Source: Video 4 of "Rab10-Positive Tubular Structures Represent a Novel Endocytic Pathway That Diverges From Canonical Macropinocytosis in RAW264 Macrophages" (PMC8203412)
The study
The authors use light to switch a photoactivatable form of the small GTPase Rac1 (PA-Rac1) on and off in living RAW264 mouse macrophages, and follow fluorescently tagged Rab10, a membrane-trafficking GTPase, during macropinocytosis (uptake of fluid by the cell surface).

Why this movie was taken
It is part of the tests of whether microtubules matter for Rab10-labelled membranes. A live RAW264 cell co-expresses EGFP-tubulin (green, microtubules), mCherry-Rab10 (red) and PA-Rac1 (not displayed); yellow is where green and red overlap. PA-Rac1 is repeatedly activated by blue light and deactivated when the light is off; the movie does not mark these periods. No microtubule drug is mentioned for this movie. Single panel, epifluorescence time-lapse. The printed clock runs from 02:10 to 20:53, read as min:s, which fits the stated ×30 playback. Scale bar 10 µm.

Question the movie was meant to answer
Where is Rab10 in the cell over time, what shapes do the Rab10-labelled structures take, and how, if at all, do their position and movement relate to the microtubules?

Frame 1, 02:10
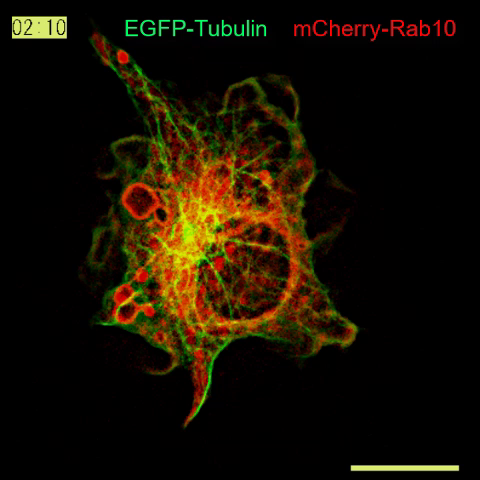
This RAW264 macrophage drinks by macropinocytosis: Rac1 drives actin into sheet-like ruffles, which close into cups and pinch off fluid-filled macropinosomes. In earlier RAW264 work with PA-Rac1, cups stayed unfinished at the cell edge while Rac1 was held on, and macropinosomes formed once it was switched off (PMC4179697). Light control of PA-Rac1 sets that switch here. Rab10 is a membrane-anchored GTPase known from recycling, secretory and ER traffic, and microtubules are the usual tracks along which dynein and kinesins move or stretch such membranes. The experiment asks whether Rab10 membranes follow those tracks.

The cell already has several large Rab10-coated vacuoles. Rab10 outlines one about 3 µm across with a smaller one beside it, and a peripheral cluster in which one vacuole is joined by a neck to a compact Rab10-rich body, perhaps a bud, a tubule's base or a fusing neighbour. These are probably macropinosome precursors: in the study's companion movies, Rab10 compartments vanish within minutes without gaining the early-endosome marker Rab5a, while classical macropinosomes beside them lack Rab10. Whether any is sealed cannot be seen. Microtubules radiate from a bright organizing centre beside the nucleus, over the nucleus and into the long processes. Rab10 is dense around that centre, probably on recycling or Golgi-associated membranes, and also rims the nucleus. Thin folds at the margin, probably ruffles, carry both signals, partly perhaps from cytosolic protein. Overlap in this crowded centre cannot show attachment; shared movement would be stronger evidence. Whether PA-Rac1 is active now is unknown.

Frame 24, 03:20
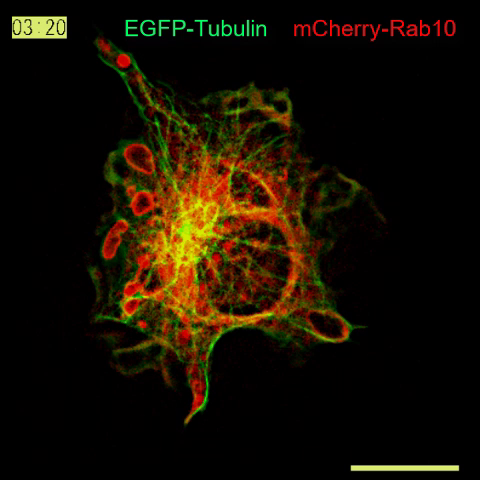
The macrophage is turning surface folds into Rab10-coated compartments while older vacuoles shrink and send out tubules. Along the left margin, two sites that held ruffle-like folds acquire Rab10 rims, faint by about 02:50 and strong by 03:20, one of them elongated and pinched at the waist. A third ring, with tubulin signal around it, takes shape in the lower-right process. Rab10 therefore arrives as folding gives way to a rounded compartment; whether the cup has closed by then cannot be seen, and the Rac1 state remains unmarked.

The 3 µm vacuole falls steadily from about 02:30 to just under 2 µm, as expected if it loses fluid and membrane. In the peripheral cluster, the neck draws out from about 02:40 into a tubule, supporting the earlier tubule-base reading. It first points toward the lower edge of the nucleus, and only by 03:20 does the path curve up toward the organizing centre. Its Rab10 overlaps tubulin along much of its length, so motor-driven pulling along a microtubule is plausible but not shown. A Rab10- and tubulin-positive arc also sharpens above the nucleus, either a long tubule or a vacuole edge.

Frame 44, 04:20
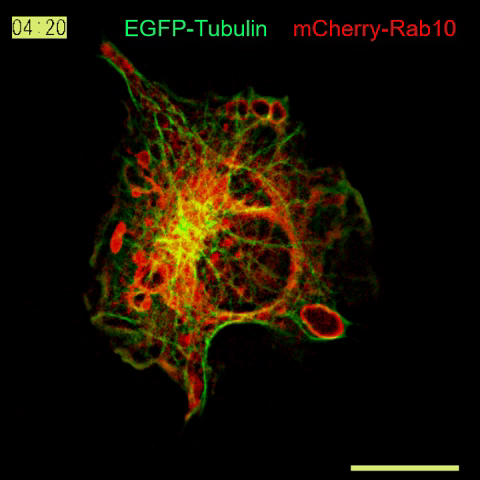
The macrophage is emptying one set of Rab10 compartments while coating a new one. Along the left margin, the uppermost vacuole shrinks steadily from just over 2 µm to about 1 µm. From 03:40 it carries a short Rab10 tail toward the cell edge, away from the organizing centre, perhaps a leftover neck to the surface or an outward tubule. The vacuole below it wrinkles and fades by about 04:10. A separate Rab10-rich body lying between the two stays bright. By 03:50 Rab10 tubules run inward from this region, and one is still joined to that body at 04:20. The pinched compartment also sends a thin, straight tubule toward the organizing centre at 03:50, gone by 04:10, while its lumen narrows. Tubules probably carry membrane away as fluid leaves, and the centre-directed ones fit dynein pulling, though tracks cannot be resolved in the crowd. A Rab10-filled vacuole in the upper-left process also collapses by about 04:00.

At the upper margin, ruffle-like folds give way to a row of Rab10 rings, mostly after 03:50. The large vacuole in the lower-right process gains a stronger Rab10 coat without shrinking, and microtubules bend around it. Meanwhile a fold on the right spreads outward with little Rab10 enrichment, so recruitment again appears to follow ruffling, whatever the unmarked Rac1 state.

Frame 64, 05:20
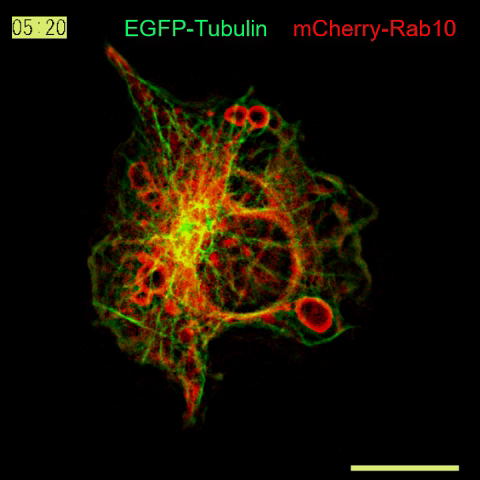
The macrophage is now sending Rab10 tubules out of its upper-margin vacuoles, the stage the left-side vacuoles reached earlier. Two neighbours in the row brighten with Rab10 while the rightmost fades, so coats rise and fall vacuole by vacuole. By 05:10 thin Rab10 tubules run from the bright pair toward the organizing centre, one continuing along a straight, tubulin-rich path. This fits minus-end-directed pulling by dynein, although no motor or moving tip is resolved.

On the left, the pinched compartment thins and vanishes by about 05:00, through collapse, Rab10 loss or leaving focus. Just above, the space bordered by the tubulin-positive fold gains a Rab10 rim from 04:30. The tubule beneath it shortens into a small body that shows a lumen by about 05:10. The rimmed space is probably a new compartment made from that fold, though closure is not visible.

The lower-right vacuole moves about 1 µm toward the nucleus, shrinking slightly, while the curved microtubule at the process edge stays behind, so those two are not carried together. Folds continue on the right and the left edge spreads; Rac1 state remains unknown.

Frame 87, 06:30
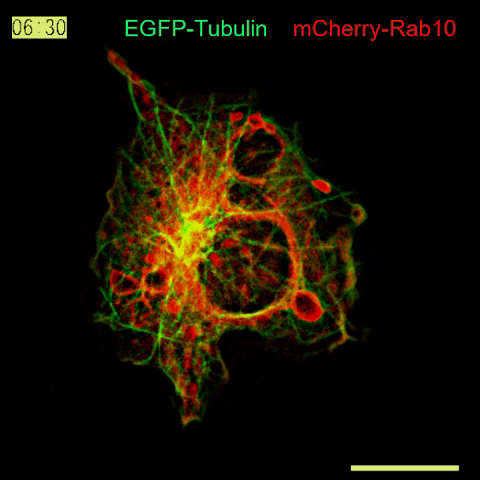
The macrophage is now coating a much larger compartment while its smaller upper vacuoles empty. A dim space about 5 µm wide beneath the upper margin, bordered by tubulin-rich strands, gains a Rab10 rim from about 06:00, nearly complete by 06:30. The inner part of the earlier arc becomes its lower edge, while the outer part separates into a strand running to the nucleus, so the arc was probably part vacuole edge and part strand or tubule. The rim arises in place, so coating need not await transport to the cell centre; tubules wrapping an older vacuole could look similar. Above it, the bright pair collapses into small Rab10-rich bodies.

On the right, folds recede, leaving a compact Rab10 body from 05:50 and a small ring at the margin. The lower-right vacuole moves another 1 µm to the nuclear edge, shrinking mainly after 06:20. From about 05:50 a thin Rab10 strand beside the nucleus points toward this vacuole. It may be a tubule drawn from it, but no junction, motor or guiding microtubule is resolved.

On the left, the upper vacuole loses its Rab10 rim as another ring appears below.

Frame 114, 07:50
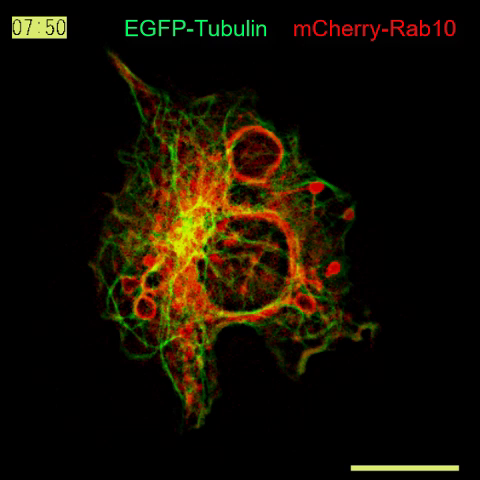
The macrophage is finishing the coat on its largest compartment while smaller ones around the edge empty into compact Rab10 bodies. The 5 µm vacuole's Rab10 rim becomes stronger and rounder without moving toward the organizing centre. The bodies on its upper edge disappear by about 07:30, through fusion with it, dispersal or loss of focus.

On the right, the compact body extends a Rab10 tubule toward the cell centre, faint from 06:40, distinct from about 07:10 and partly beside tubulin strands. A second leaves at 07:30 at a steep angle to the first, so the tubules do not all aim at the organizing centre; differently oriented microtubules could guide them, but this is unresolved. Below, Rab10 gathers from 07:10 as a marginal fold recedes, first as a body with an irregular tail, then compact by 07:50. The small marginal ring also loses its lumen.

The lower-right vacuole shrinks from about 2.4 to 1.6 µm but stays at the nuclear edge, separating emptying from transport. On the left, one ring collapses as its lower neighbour rounds up with a stronger Rab10 coat.

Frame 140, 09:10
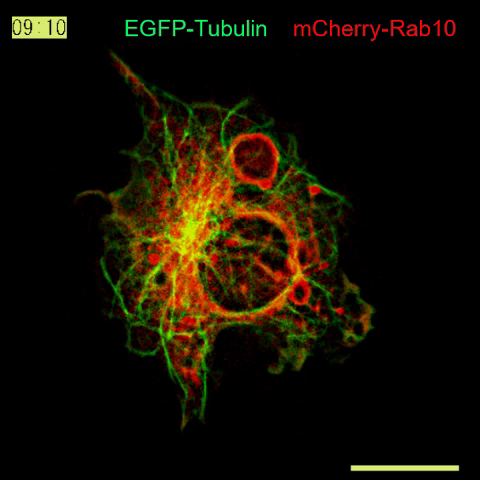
The macrophage is starting to shrink its largest compartment as membrane folds build up again at its edge. The upper vacuole narrows from about 4.8 to 4.3 µm and, from 08:20, carries a Rab10-rich bud on its lower edge. The bud lasts, so it is probably a budding site or tubule base, although a small vesicle docking there would look the same.

On the right, the upper compact body loses its inward tubule and shrinks, and the marginal body disperses. The lower body moves toward the nucleus from 08:20 and thins into an inward-pointing streak by 08:50. Microtubules converge where it points, so transport along them is plausible. At that nuclear edge, a new Rab10 ring opens from 08:20 between the nucleus and the older vacuole. The older one shrinks and, by 08:30, extends a Rab10 tail outward, away from the nucleus; by 09:00 separate small bodies lie along that line, probably pieces of the tail, and the two rings have become one, through fusion or collapse of the older. Membrane can therefore leave in either direction. From 08:30, a straight Rab10 tubule also sharpens over the nucleus, pointing toward them.

The left ring loses its Rab10 by about 08:40, while a tubulin strand running from its rim toward the organizing centre, carrying some Rab10, stays in place. Lower-right folds broaden with little Rab10 enrichment, and a thin process extends on the left, perhaps renewed Rac1 activity.

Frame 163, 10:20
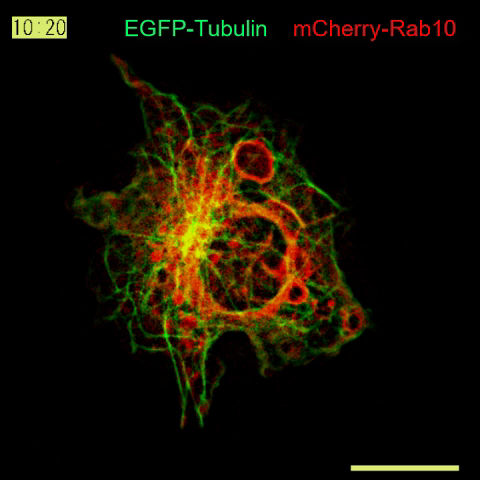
The macrophage is shrinking its largest vacuole and coating a new one from the renewed folds. The upper vacuole narrows from about 4.3 to 3.5 µm and loses its lower bud by about 09:50. A Rab10 line then appears between this vacuole and the nucleus, and by 10:20 it is a sharp arc several micrometres long, strongly overlapping tubulin. The bud may have been drawn out into this tubule, supporting a tubule base, but continuity with the vacuole is not resolved. The arc bends around the nucleus, and at 10:20 a fainter Rab10 strand continues from its outer end toward the margin, so it is not simply aimed at the organizing centre. A curved microtubule could guide it, although confinement between organelles could also shape it.

At the right margin, an irregular fold becomes a Rab10 ring nearly 2 µm across, clearest after 09:50, probably a newly formed compartment whose closure cannot be judged. Adjoining lower folds flatten into a spread edge, and the thin left process broadens into a sheet; neither becomes strongly enriched in Rab10. The upper-right compact body briefly grows a tail around 09:40, then disappears by 10:20, through transport, dispersal or loss of focus. The ring at the nuclear edge stays put.

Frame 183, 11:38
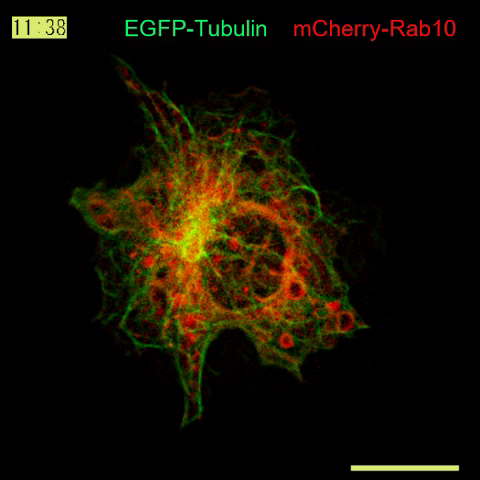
The macrophage is emptying its largest vacuole while Rab10 moves onto smaller compartments. The upper vacuole shrinks slowly, from about 3.6 to 3.2 µm by 11:00, and by 11:27 only a faintly rimmed space about 2 µm wide remains. Rab10 is probably leaving as it shrinks, but the clock jumps across this step and the whole cell then goes out of focus. Its rim loses about half its signal while the marginal ring loses a third and the nuclear-edge ring a tenth, so focus may account for part of the loss.

Near the lower-right folds, a faint ring gains a strong Rab10 coat by 11:00 and then tightens to little over 1 µm, while its marginal neighbour keeps its lumen beside a new compact body. The broadened left sheet now encloses two Rab10-lined spaces, probably young compartments made from its folds, so its earlier lack of enrichment was a stage.

The nuclear arc is gone by about 10:40, too briefly visible to show tubule transport. Meanwhile, a nearby straight peripheral microtubule bows into a hook around a faintly Rab10-lined space, perhaps buckling under an inward or retrograde push, with no Rab10 membrane visibly riding along it. Thin new folds at the upper margin suggest renewed ruffling.

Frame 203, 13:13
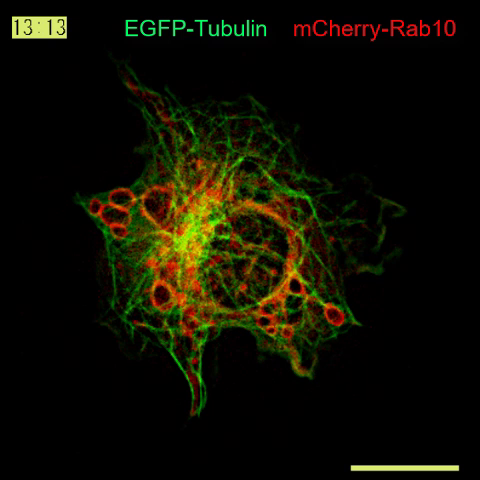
The macrophage has shifted its Rab10 coating to the left sheet, confirming that its two lined spaces were young compartments. By 12:23 Rab10 strongly rims them, and from 12:43 four crowded rings fill the sheet. Closer to the organizing centre, a small Rab10 ring lies beside a larger, faintly rimmed space. Between 12:33 and 12:53 the small ring flattens into that space's wall, which becomes strongly coated around a lumen about 3 µm wide, through fusion or progressive coating. Below it, the smaller of two touching rings loses its lumen by 12:43 while the larger stays at 2.2 µm, so collapse is likelier than fusion.

At 12:33 a straight tubulin strand already runs from the lower edge of the left cluster to the organizing centre. Rab10 comes up along it at 12:43, peaks about 12:53, then fades. A tubule drawn along an existing microtubule fits this order, but the rings themselves do not follow it inward.

With the haze gone, the former upper vacuole still lacks a clear Rab10 rim although other rings keep most of theirs, so its loss was largely real. The lower-right coated ring shrinks and fades as small rings gather at the nuclear edge. Thin folds with little Rab10 spread on the right, probably renewed ruffling.

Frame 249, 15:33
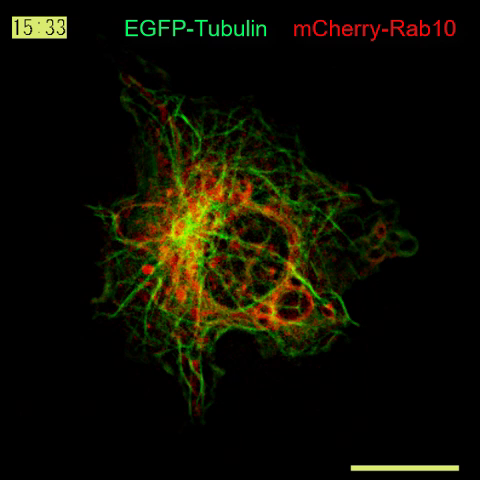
The macrophage is emptying its left-side compartments through tubules that form along microtubules already in place, while coating a large new one beside the nucleus. In the left sheet, the lowest of four rings disappears by 13:53; the ring above rounds up without enlarging, so collapse is likelier than fusion. From that site two straight, parallel Rab10 lines come up toward the organizing centre, faint at 13:43 and strongest around 14:13. Tubulin strands mark both paths at 13:33, before Rab10 does, which fits membrane drawn along microtubules by dynein. A third Rab10 line follows a tubulin strand along the cell edge, at right angles to these, so not every path leads to the centre. The remaining rings shrink, collapsing fastest after 14:43, and the 3 µm vacuole nearby and the 2 µm ring below disappear too. By 15:33 little more than a hairpin of Rab10 remains, its arms reaching toward that centre and partly overlapping tubulin; a flattened vacuole's edge could look alike.

By 14:23 Rab10 rims a roughly 3.5 µm compartment at the lower-right nuclear edge, where strands had bordered smaller spaces; two small rings vanish nearby, perhaps by fusing with it. The tubulin strands crossing it probably pass over or under it. The coated ring in the adjacent process shrinks to about 1 µm.

On the far right, folds curl into small rings, some gaining faint Rab10 after 14:43, so recruitment again follows folding; the Rac1 state remains unknown.

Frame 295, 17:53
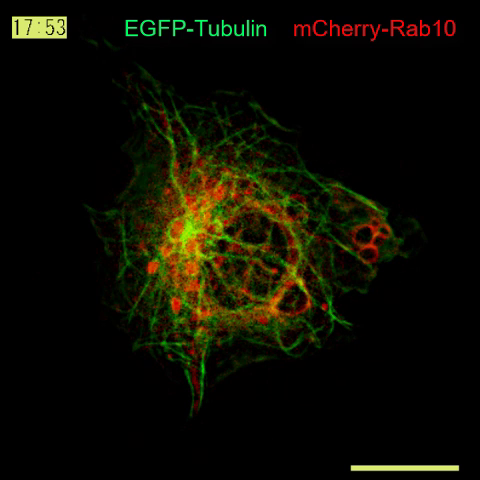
The macrophage is maturing the far-right folds into strongly coated vacuoles while its older compartments finish emptying. The small rings there, faintly lined at 15:33, gain Rab10 steadily and are sharply rimmed by 17:53, the largest about 2 µm across; the outermost, tubulin-bordered ring is lost. This supports the idea that folding precedes Rab10 recruitment. Microtubules run up to the group, but it shifts inward only about 1 µm, so coating occurs at the periphery without transport to the centre.

On the left, the hairpin's bend and upper arm fade by about 16:03. A lower Rab10 line, ending at a compact Rab10 body beside the organizing centre, lasts until about 16:23. Tubulin still outlines the loop after most of its Rab10 has gone, so membrane or Rab10 leaves while the microtubules stay. Compact Rab10 bodies become more distinct around the centre and may hold membrane retrieved through the tubules, but no transfer is resolved.

The vacuole at the lower-right nuclear edge changes from round to pointed by 16:43, its tip aligned with a tubulin-rich strand. Pulling along microtubules could deform it, as could squeezing against the nucleus as it loses fluid. Its small neighbour loses its lumen, and the ring in the adjacent process collapses to a dot.

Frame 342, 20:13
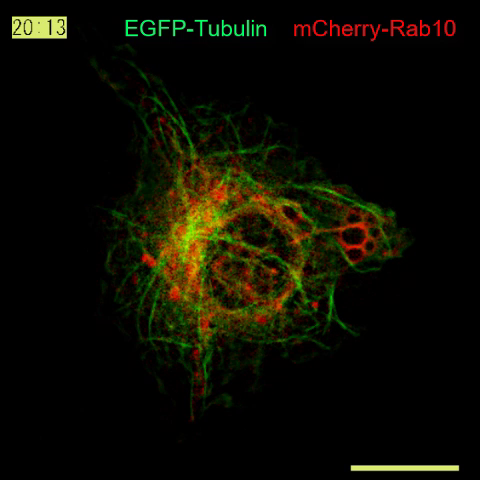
The macrophage has brought its far-right vacuoles to the tubule-forming stage. By 19:43 their Rab10-coated membranes pack into a rosette with closely apposed walls, and the central vacuole has enlarged from about 2 to 2.2 µm, mostly before 19:10, through fluid intake or fusion with a neighbour. By 20:03 it has a Rab10 tubule, and by 20:13 this runs 3–4 µm to the nuclear edge, while the rosette itself has moved inward only about 1 µm. Membrane therefore extends toward the cell centre well ahead of its parent vacuole. A faint tubulin line coincides with the tubule along its outer stretch at 20:13, and stronger tubulin strands meet it near the nucleus, so a guiding microtubule is plausible. No such line is clear there at 19:53, so which came first is unresolved. A short Rab10 line also leaves the rosette's lower ring from about 19:43, running along the margin rather than toward the organizing centre.

The pointed vacuole at the lower-right nuclear edge loses its lumen and Rab10 rim, mostly between 18:13 and 19:03, completing its emptying in place. At the upper-right nuclear edge, a small compartment gains a clearer Rab10 rim from 18:33, with tubulin-rich strands curving around it.

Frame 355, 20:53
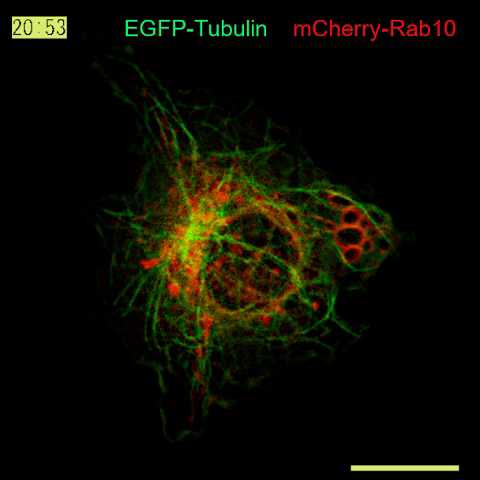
The macrophage ends the movie still moving Rab10 membrane inward by tubules while its far-right rosette stays near the edge. The central vacuole keeps its roughly 2.3 µm lumen and shifts inward by less than 0.5 µm. Its long tubule persists through 20:33, still overlapping a faint tubulin line. At 20:43 two tubules diverge from the rosette toward the nuclear edge, but by 20:53 only short inward-pointing strands remain. Scission, retraction or loss of focus could explain this.

In the rosette, the upper neighbour gains a stronger Rab10 coat, and an elongated ring appears above it beside peripheral microtubules, so coating continues there. The small compartment at the upper-right nuclear edge narrows. Left of the organizing centre, two touching Rab10 bodies merge or realign into one streak pointing toward it.

Across the movie, tubules often extend along centre-directed paths while most vacuoles empty near where they were coated. This fits microtubule-guided tubulation, but without a drug this cell cannot test dependence. In the study's nocodazole movie, which should lack microtubules, Rab10 compartments pile up in clusters near the cell edge and put out only short tubules, as expected if microtubules draw the long ones inward.

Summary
This macrophage repeatedly folds its surface, gathers Rab10 onto vacuoles, probably macropinosome precursors, then shrinks them and draws some of their membrane away as tubules, mostly inward. Rab10 already coats a 3 µm vacuole at 02:10. By 03:20 Rab10 rims replace left-side folds, and a peripheral vacuole's neck has become a tubule. Upper-margin vacuoles repeat the sequence, gaining coats from 03:50 and tubules by 05:10. From about 06:00, a 5 µm space gains a coat in place, then shrinks until its rim is lost around 11:30. A left-side cluster fills by 13:13 and sends Rab10 along tubulin strands already in place (13:33–14:13). It collapses by 15:33, leaving a Rab10 hairpin beside the microtubule-organizing centre. Far-right folds become sharply coated by 17:53, pack into a rosette by 19:43, and send out a tubule 3–4 µm long by 20:13. The Rab10 pool around the organizing centre persists but dims to about half, at least partly through bleaching. Microtubules probably guide extension, while Rac1 probably drives the folding, but unmarked light periods prevent linking any step to Rac1 state.

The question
The movie answers much of this. Rab10 is concentrated around the organizing centre, and also lies at the nuclear rim and on rings, tubules and compact bodies. Rings coat mostly near the periphery (03:20, 17:53), though some do so near the nucleus (06:30, 15:33). Tubules often point toward the organizing centre and overlap tubulin (03:20, 05:20, 14:13, 20:13). The best evidence for guidance is order: tubulin strands lie in place before Rab10 appears along them (12:33–12:43, 13:33–13:53). Most vacuoles barely move, and the lower-right vacuole's roughly 2 µm inward shift (04:20–06:30) is the main exception. Some Rab10 tails run at other angles or outward (04:10, 07:30, 08:40), and overlap in a crowded cell does not show attachment. Dependence is untested here. In the study's nocodazole movie, Rab10 compartments still form but cluster near the edge with only short tubules, so microtubules appear needed for long inward tubules rather than for coating.

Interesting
Many Rab10 vacuoles shrink and disappear close to where they were coated (08:20–11:38, 13:53–15:33). They could lose membrane and fluid through tubules, or still be open to the outside and drain. I am confident of the shrinkage, but not of its cause. In the companion movie, Rab10 compartments vanish without gaining Rab5a, which argues against ordinary macropinosome maturation. A membrane-impermeant quencher with fluid-phase dextran would show whether they are sealed.

Adjacent vacuoles gain and lose Rab10 at different times (04:20–05:20), so each compartment's own age or lipids may set recruitment. I am fairly confident of the asynchrony, though focus contributes. Imaging phosphoinositide sensors with Rab10 in three dimensions would test this.

The final rosette holds closely apposed walls while its central vacuole enlarges (17:53–20:13), and peripheral microtubules arch around it at 20:53. Tethering before fusion, or crowding within a microtubule-bounded space, could explain it. Rab10 clusters also form in the nocodazole companion movie, so a microtubule boundary is probably not required, but I am unsure. Content mixing between differently loaded vacuoles would test fusion.

